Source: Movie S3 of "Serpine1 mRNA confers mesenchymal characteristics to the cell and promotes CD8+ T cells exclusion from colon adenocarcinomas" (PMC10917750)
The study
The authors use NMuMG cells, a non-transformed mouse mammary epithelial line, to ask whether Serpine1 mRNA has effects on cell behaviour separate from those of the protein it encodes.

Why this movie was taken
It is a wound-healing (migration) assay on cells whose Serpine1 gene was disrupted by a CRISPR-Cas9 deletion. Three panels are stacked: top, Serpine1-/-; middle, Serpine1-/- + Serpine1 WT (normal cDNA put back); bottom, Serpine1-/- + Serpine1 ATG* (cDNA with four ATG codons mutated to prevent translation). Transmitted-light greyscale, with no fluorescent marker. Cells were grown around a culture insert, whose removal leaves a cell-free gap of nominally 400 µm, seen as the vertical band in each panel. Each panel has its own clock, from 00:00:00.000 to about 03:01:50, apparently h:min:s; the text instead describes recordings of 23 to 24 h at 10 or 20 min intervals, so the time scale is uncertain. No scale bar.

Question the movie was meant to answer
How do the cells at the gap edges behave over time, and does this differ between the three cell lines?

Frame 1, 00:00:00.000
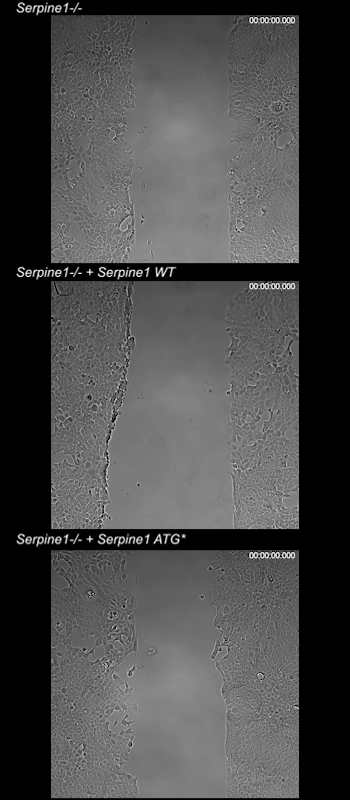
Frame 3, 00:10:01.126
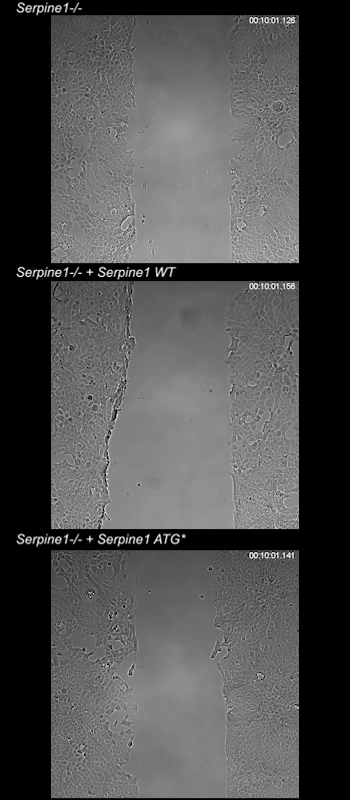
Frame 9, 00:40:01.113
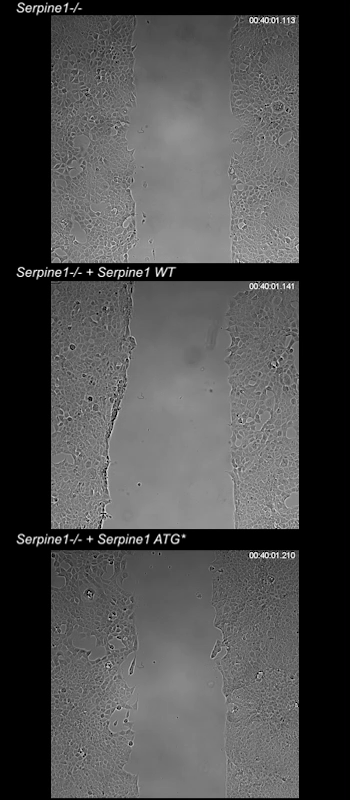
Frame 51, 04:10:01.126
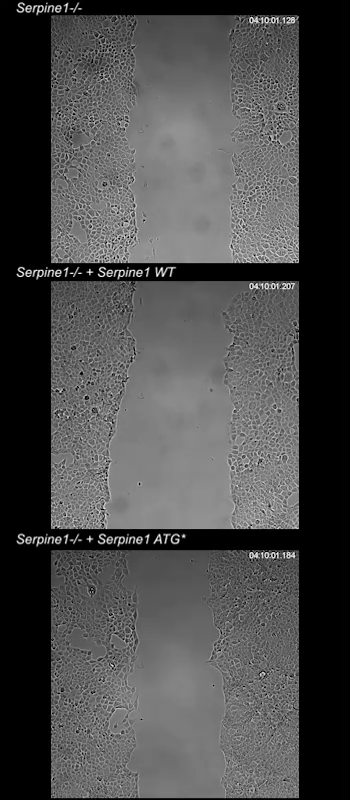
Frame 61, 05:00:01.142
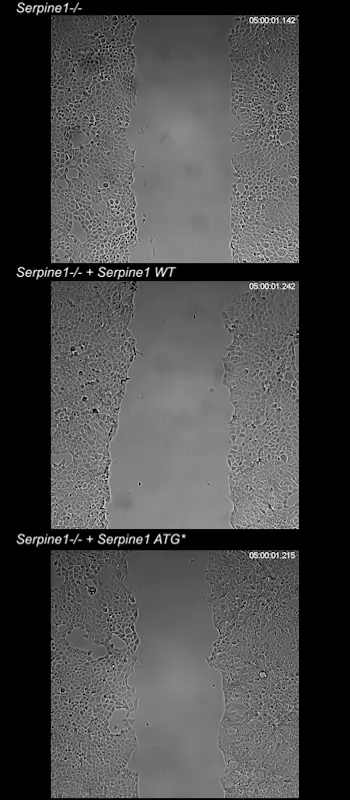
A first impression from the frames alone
Borders backed by holes stall, and start to move around the time the holes fill. The ATG* border with several holes behind it lags until about 12 h, while the facing border of the same line moves several times further. It joins in as its holes close (12:50 to 17:30). Both knockout sheets also contain holes, and their borders begin to creep at about 12-13 h as the holes shrink, speeding up after the last one closes near 20:00. Holes may compete with the wide gap as places to spread, or break the mechanical link to followers. If so, part of the apparent genotype effect could come from how intact each monolayer was at the start. Against this, the knockout stays slow after its holes close.

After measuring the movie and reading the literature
Hole-ridden sheet lagged once; cause untested
In one film of a wound-closing test, the most hole-ridden cell sheet lagged behind its intact partner until its holes filled, but sheets with few holes also started slowly and stretches without holes on the lagging border were slow too, so holes are not shown to be the brake.

The needed experiments, hole area against advance over many fields and ablated holes behind a fast border, cannot be done with this film. What can be tested does not establish that holes hold a border back.

When a sheet borders a wide gap, advance depends on edge cells and on the tissue behind. The reported pattern is clear on one of six borders. The left ATG* sheet carries about 1000 px2 of holes and the facing sheet almost none. From 4 to 12 h the right border moves 10.9 px and the left 3.3. The left speeds up at 14.5 h (bootstrap 13.5-15.0), latest of the six, while its holes halve at 11.3 h and vanish by 16 h. In another ATG* field, printed in Fig. S6C, holes are few and both borders advance about equally by hand reading.

The wider claim fails. Six of six borders accelerate at about 10-14.5 h, including two with hardly any hole area, so closing holes will coincide with onset anyway. The right knockout sheet, with about a quarter of the left's hole area, is equally slow, and knockout timing overlaps WT.

Tests inside borders are mixed. On ATG* left, four hole-free bands advanced 2.4-5.6 px, less than all eight facing bands (7.2-14.2), so the lag is border-wide; but one of the four sped up early, at 10.5 h. The four holed bands did move less (2.7 against 3.9 px, P=0.14) and later (14.3 against 13.3 h, P=0.33). On KO left the direction reversed. Area is insufficient: all hole area added to the front would supply about 4 of 11 px on ATG* left, and 0.5-2.3 of 12-14 px in knockout.

I had expected the holed sheet to be sparser. Crude counts say otherwise: ATG* left had more dark spots than right in 9 of 9 settings. Sparse filling is therefore not supported, though the counts resolve cells poorly.

Hole-free panels (5 of 5 in S1 and S2) cannot repeat the test. The S2 knockout lags to about 4 h and is slower than control (48 and 63 against 130 and 137 µm at 12 h, each gap taken as 400 µm although the two differ by 30% in pixels). A genotype-associated deficit thus exists without holes. The S3 knockout moved only about 12-15 µm on the same assumption; objective, handling and sheet state differ.

I judge a general slow start plus line and side differences likeliest (40%), broken linkage 20%, competition 10%. All are inferred. Nearest work opened is PMC6110746, on followers selecting leaders; only this one-border coincidence remains new.

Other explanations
1. Holes break mechanical linkage over the border: about 20%. For: worst-holed ATG* band (487 px2) moved least (1.2 px) and sped up at 15.25 h as its last hole vanished (15.3 h); lean of the band tests. Against: row 130, hole-free, also 15.25 h; KO right slow with few holes; KO left bands reversed. Forces not measured.

2. Holes compete for spreading area: about 10% as main cause. Even if all hole area were added to the front it would give about 4.1 px on ATG* left against an 11.1 px deficit to its partner at 15 h, and 2.3 (KO left) and 0.5 px (KO right) against 12-14 px deficits to WT at 18 h. True hole area is somewhat larger than segmented.

3. Line or genotype alone: about 15%. KO remains slow after closure (1.0-1.2 px/h against 1.6-2.4 in WT), and hole-free S2 KO is slower than control. Cannot explain ATG* left against right.

4. Crowding or edge damage: about 15%. More dark spots on the slower ATG* side (9 of 9 settings), but a spreading sheet thins as a result of moving, so direction is unclear; WT left begins as a folded margin, ATG* left is ragged.

5. Artefact: duplicates, drift and first-hour focus change checked; none makes the ATG* asymmetry.

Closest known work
Nearest opened: PMC6110746, in which followers pull on and select leaders at the wound margin, with force correlated over about 160-170 µm. Same: the sheet behind decides margin behaviour. Differs: confluent sheets, no holes, leader spacing rather than delayed onset. Left as new: only the single-border coincidence of hole closure and late release. PMC13404738 (opened; preprint): proliferation and compression behind the front drive large-gap closure; no residual holes in the passages read. PMC4506581 (opened): separates motility from proliferation in scratch assays, taking a uniform initial density. PMC10917750: source, opened. Abstract openings only: PMC5507264 and PMC4776176 (density and collective migration), PMC12731330 (poor reproducibility of scratch assays). No search result described residual holes behind an insert edge as a covariate; seven searches of openly licensed papers cannot exclude one.

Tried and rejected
Band and row tests of holes against advance: ATG* left leaning but P=0.11-0.33; KO left reversed; WT right also reversed (holed 9.5, free 8.0 px, 2 bands). In eight-band rank correlations with whole-sheet hole area: ATG* left -0.46, KO left +0.61, WT right +0.44, WT left -0.25, KO right +0.17, ATG* right +0.59 (P not calculated, most hole values near zero). Six-border correlation -0.49, P=0.33. Sparse-sheet explanation: contradicted by spot counts. Flow maps: movement fades with depth in all sheets and is weakest in KO; no clear pull toward holes, with velocities near the detection limit. Individual band break times scatter widely in KO right (5.75-18 h), so band timings are weak evidence. Two scripts failed or gave gaps when the ATG* gap closed and were rerun. First-hour hole maps discarded for low contrast.

